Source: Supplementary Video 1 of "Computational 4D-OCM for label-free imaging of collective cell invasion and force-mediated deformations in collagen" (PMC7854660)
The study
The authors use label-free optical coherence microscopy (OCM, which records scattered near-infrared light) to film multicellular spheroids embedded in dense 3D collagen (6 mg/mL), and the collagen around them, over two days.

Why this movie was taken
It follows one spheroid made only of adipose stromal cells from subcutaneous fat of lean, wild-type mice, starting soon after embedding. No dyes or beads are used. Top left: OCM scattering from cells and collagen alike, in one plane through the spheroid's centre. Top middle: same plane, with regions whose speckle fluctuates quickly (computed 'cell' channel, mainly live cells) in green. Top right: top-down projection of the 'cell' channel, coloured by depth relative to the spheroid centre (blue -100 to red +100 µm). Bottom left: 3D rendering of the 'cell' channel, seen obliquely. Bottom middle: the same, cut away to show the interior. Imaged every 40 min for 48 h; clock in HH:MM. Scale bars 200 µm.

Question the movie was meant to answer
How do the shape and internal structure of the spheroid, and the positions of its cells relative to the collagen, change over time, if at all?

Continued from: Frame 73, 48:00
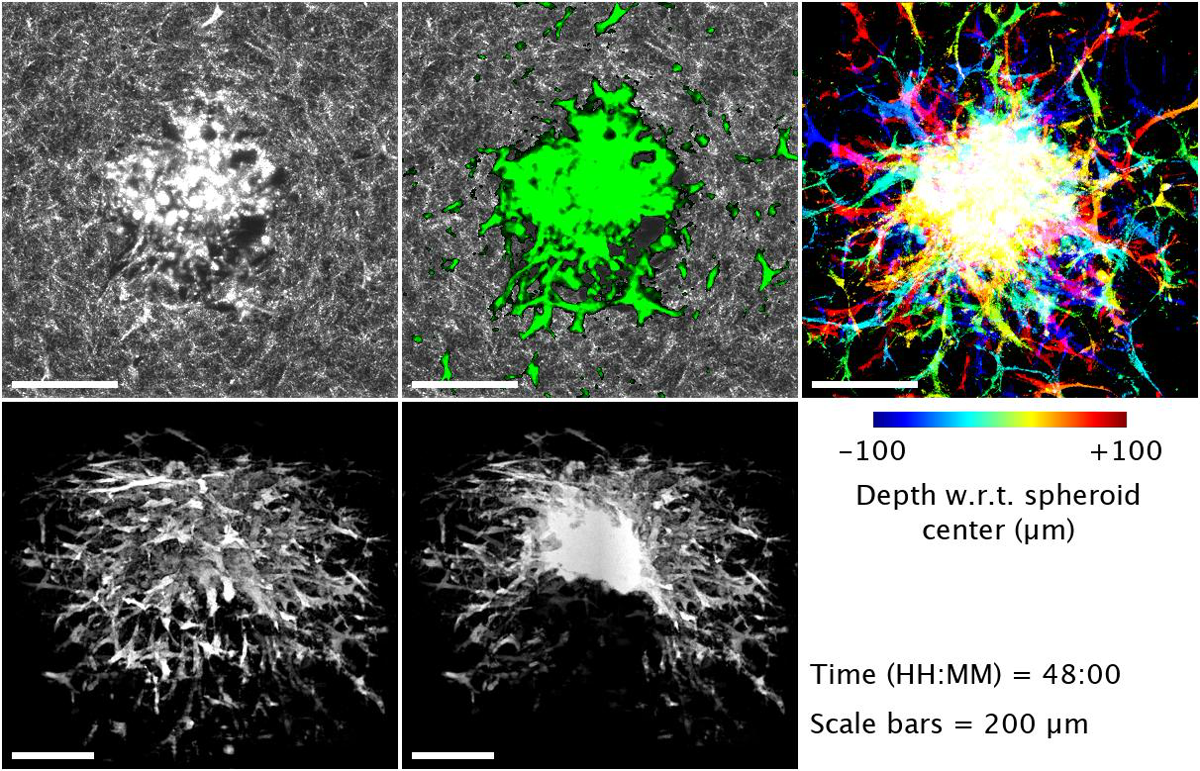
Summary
Adipose stromal cells begin as a cohesive ball about 300 µm across in dense collagen, with rounded surface cells and no visible invasion at 00:00. Fine processes appear around 02:00 and cover most of the perimeter by 12:00, reaching about 100 to 110 µm while most cell bodies stay put. From the first hours the surrounding gel also creeps inward on all sides. From about 14:00, pockets open at the rim, and by 18:00 to 24:00 spindle-shaped and stellate bodies lie well outside the core. This order, with processes first and bodies later, fits mesenchymal migration: integrin grip, actomyosin pulling, then rear release, although none of these molecules is imaged. By 30:00 the dense core has shrunk to about 230 µm, and the front stands about 190 µm beyond the original surface, with the longest strands over 300 µm beyond it. From 36:00 to 48:00 the visible shell fills little further, but a third to a half of its front has left the field; its cells keep reshaping and turning over. Meanwhile the core becomes ragged and granular.

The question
The movie answers the question clearly for outer shape and cell position. The ball is compact and gently scalloped at 00:00, spiked at 12:00, surrounded by spindle-shaped cells at 24:00 and enclosed in a branching shell at 36:00 and 48:00, with cells present at all sampled depths. It answers only partly for internal structure: the solid central plane gains rim pockets (24:00, 36:00) and looser packing (48:00), but the deeper half is poorly seen, perhaps because light is lost. Cells clearly enter collagen that was initially cell-free, and they move it: gel 110 to 150 µm from the original surface is drawn in by about 0.7 µm at 12:00, 1.6 µm at 24:00 and nearly 2.5 to 3 µm by 42:00, then holds until 47:20. Fibroblast spheroids elsewhere likewise pull inward from embedding onward (PMC13738475). Yet no lasting radial tracts appear in this plane. How much squeezing or digestion helps the cells through is not resolved, and this is one spheroid.

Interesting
1. The rim pockets persist and change shape instead of being refilled by collagen, even though the gel beside them moves inward by 2 to 3 µm. The core has therefore withdrawn or emptied by far more than its wall has followed. The wall may be stiff or plastically remodelled, or fluid may hold the pockets open. I am confident they exist, but unsure of the cause. Contractility (blebbistatin) or protease inhibitors, with labelled collagen and a fluid tracer, could separate departure, contraction and digestion.

2. One rounded flank cell stayed within about 10 µm of its place for all 48 h while its neighbours invaded. Its fast-fluctuating signal persisted, so it is probably alive; it could be a different stromal subtype or poorly adhered. Confidence is high for its immobility and low for its identity. Lineage reporters and a live death dye would help.

3. The core's scattering breaks into bright, cell-sized grains by 47:20, before an abrupt change of the whole plane at 48:00. Cells may be rounding as contacts weaken, or becoming stressed, although much of the core still shows fast fluctuation. Confidence is moderate for the change and low for its meaning. Cadherin, hypoxia and cleaved-caspase staining of timed sections could distinguish these.

